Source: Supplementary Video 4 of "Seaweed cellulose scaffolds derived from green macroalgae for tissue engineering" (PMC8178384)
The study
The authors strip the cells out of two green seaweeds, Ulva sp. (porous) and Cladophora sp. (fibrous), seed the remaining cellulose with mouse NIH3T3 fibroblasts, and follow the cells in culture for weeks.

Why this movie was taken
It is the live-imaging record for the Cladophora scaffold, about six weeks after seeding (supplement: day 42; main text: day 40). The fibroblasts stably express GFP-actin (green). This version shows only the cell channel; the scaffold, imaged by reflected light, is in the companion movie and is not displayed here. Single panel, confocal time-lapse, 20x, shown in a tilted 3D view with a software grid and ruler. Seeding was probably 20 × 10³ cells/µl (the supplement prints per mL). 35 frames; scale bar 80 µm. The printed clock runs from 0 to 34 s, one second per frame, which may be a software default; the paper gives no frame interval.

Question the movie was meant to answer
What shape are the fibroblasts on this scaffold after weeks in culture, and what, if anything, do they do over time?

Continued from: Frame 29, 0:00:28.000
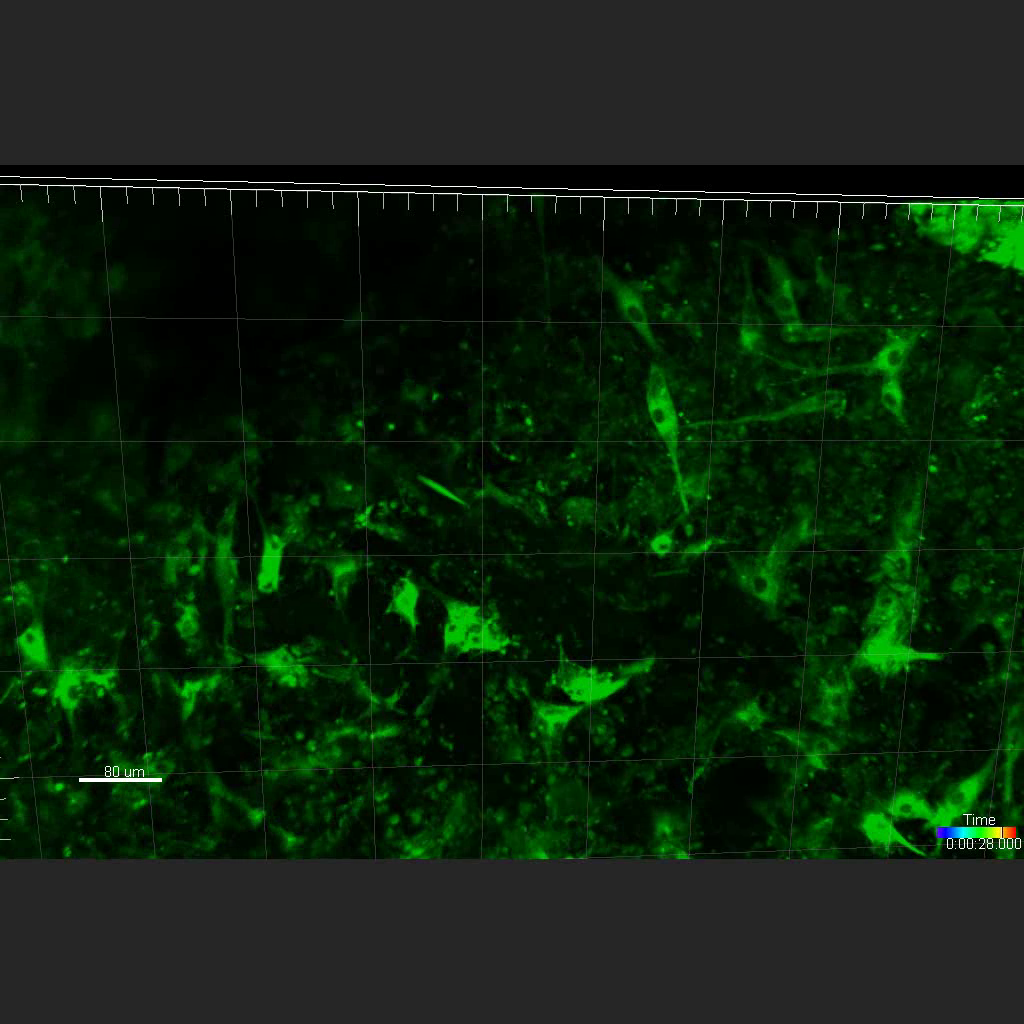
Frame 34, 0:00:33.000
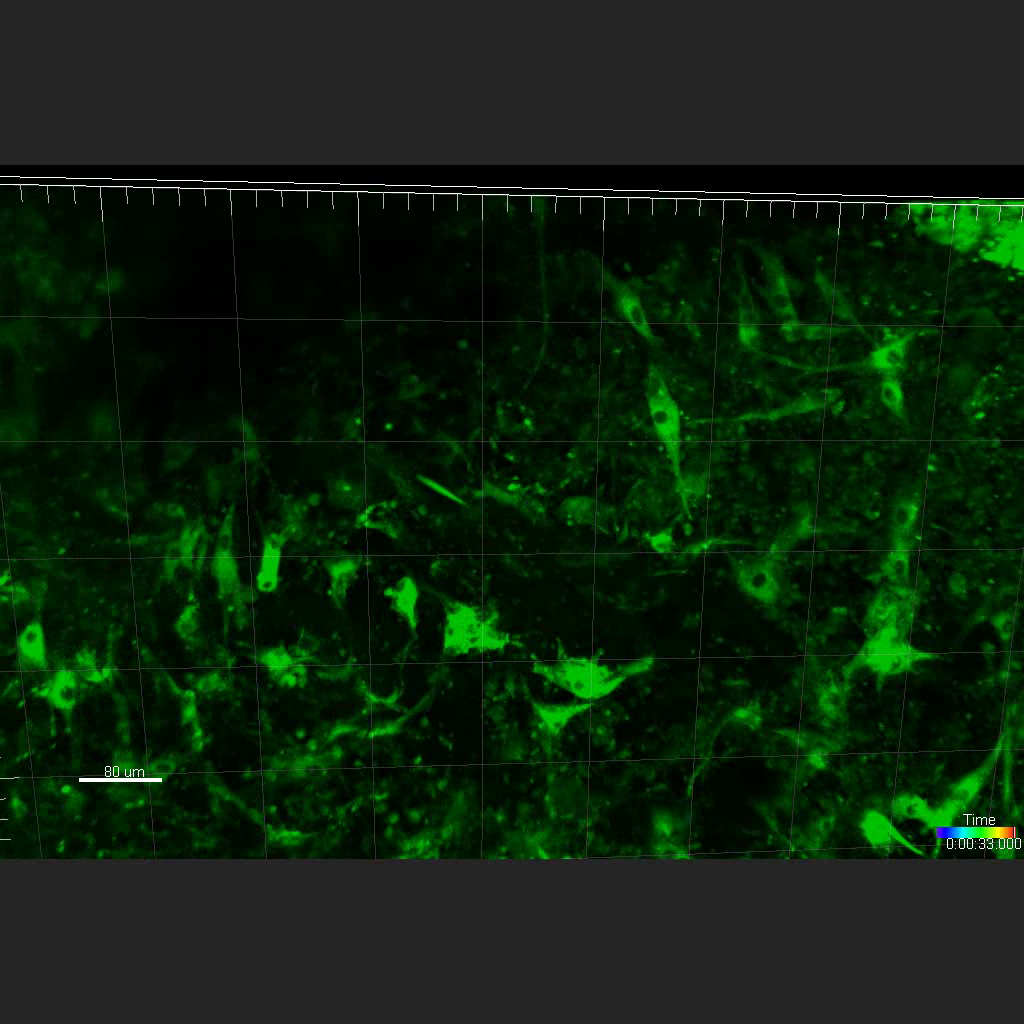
The spread fibroblast above the triangular one widens on the side away from its curved arm. Its knobbly upper edge fills into a broader sheet with a ragged, spiky margin, and its bright body area grows by about half while the arm holds. A dark seam again separates it from the neighbour below. New actin-driven protrusion opposite a retained adhesion would widen the cell this way without moving it far.

The small cell beside the central one compacts into a smooth teardrop, then puts out a short side bud late in the interval. A fine, beaded strand comes to link its tail with the upturned foot of a slender cell below. A neighbouring slender process brightens into an arc along the line of the central cell's old streak, perhaps reusing the same foothold, although a process entering the imaged depth would look similar. In the emptier upper region a thin process advances roughly 60 µm, which the steady cellulose image makes a likely true extension.

The small ring below the teardrop-turned-spindle becomes angular, as it had been a few steps earlier, so it fluctuates rather than clearly starting to spread. The bright cell's side arm shortens. The spindle keeps its long process, broader at its base and frayed at its tip. The central sheet holds; the narrow tail is now short and faint. These cells look alive and mechanically active, exploring mostly from fixed sites.

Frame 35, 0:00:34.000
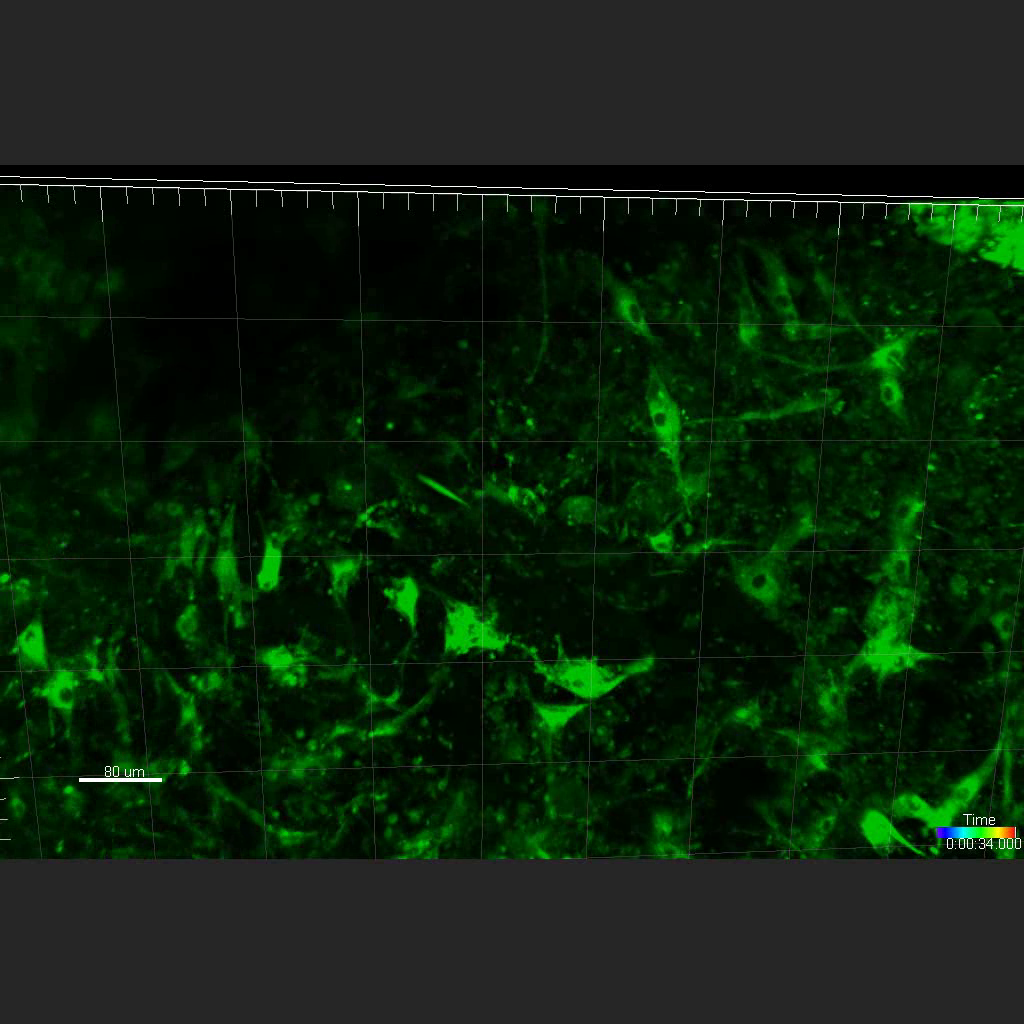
The fibroblasts hold their anchorage through this last step, and only their edges change. The central cell keeps its straight-sided sheet, and its smaller neighbour keeps its side bud, so that bud has lasted beyond a single step. The spread cell keeps its curved arm while its opposite margin stays ragged and spiky. A beaded strand now joins that margin to the nearest corner of the central cell, where only short, broken pieces lay before; it may be fine protrusions or retraction fibres meeting, though debris would look similar.

Among the elongated cells to the left, one gains a small, brighter foot at its lower end, probably local protrusion or a tip entering the imaged depth. At the left edge, both the compact cell and its ragged neighbour keep their dark, probably nuclear, areas, and the ragged one keeps reworking its projections. The slender process near the right edge still reaches the small compact cell.

One step cannot show lasting direction, but it fits the pattern so far: cells stay put while their protrusions turn over.

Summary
GFP-actin fibroblasts on stripped Cladophora cellulose appear to grip mostly fixed sites while actin assembly probably pushes processes out and actomyosin pulls them back. Times are printed-clock values; real intervals are probably far longer than seconds. At 0:00 the population is mixed: spindle, triangular, star-shaped and rounded. Between 0:01 and 0:04, and again at 0:15 to 0:17, several cells change together and the cellulose in the companion movie changes too, so the sudden appearance and fading of the central cell's long process are probably depth changes. Between these shifts the cellulose is steady but cells still reshape. The spread cell beside the triangular one grows a curved arm by 0:09, thickens it by 0:23 and widens on the opposite side by 0:33. A cell near the right edge extends a process that meets a compact cell at 0:24 and stays to 0:34. The teardrop cell becomes a spindle from 0:23 to 0:28 while its nucleus stays nearly in place. The bright cell farther right shoots out a side arm at 0:25, then shortens it. The narrow tail weakens to a short, faint stub. No division is evident.

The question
Partly answered. After about six weeks the fibroblasts have mixed shapes: spindles with thin processes, triangular and angular spread cells, and some compact ones (0:00, 0:18, 0:34). Over time they reshape without travelling far. The clearest evidence comes while the cellulose image is steady: the teardrop's change to a spindle (0:23 to 0:28), the right-edge cell's long reach (0:14 to 0:24), and the spread cell's widening (0:28 to 0:33). Many cells are therefore alive and active. The movie cannot give speeds without a frame interval or show how this state developed. With the scaffold hidden it cannot show whether fibres guide shape, and the companion gives only a partial view. Changes during the two depth shifts cannot be counted as motility.

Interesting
1. Protrusion without travel: the teardrop and right-edge cells extend processes of about 70 to 120 µm while their nuclei barely move. The fibroblasts may be testing sparse footholds, or strong adhesions may hold their bodies. I am fairly sure of the pattern, unsure of the cause. Track nuclei with timed z-stacks, image paxillin, and compare fibronectin-coated with plain scaffold.

2. Reach across open gaps: the right-edge process crosses a region with little reflecting cellulose in the companion movie, and a faint process advances through the emptier upper region from 0:28 to 0:33. Their tracks may be deposited matrix, other cells or a surface below the scaffold. I have moderate confidence that both are growth, and low confidence in any cause. Add fibronectin staining and a membrane marker, with full-depth stacks.

3. An unchanging rod: a short straight rod near the middle keeps its angle from 0:00 to 0:34 while cells around it remodel. Its right end stops where two image tiles appear to join, and a dim, thin process continues nearby, so its true length is unknown. It may be autofluorescent wall or part of a slender cell held in a groove; I cannot choose. Image an unseeded scaffold without tiling and stain nuclei and cellulose.

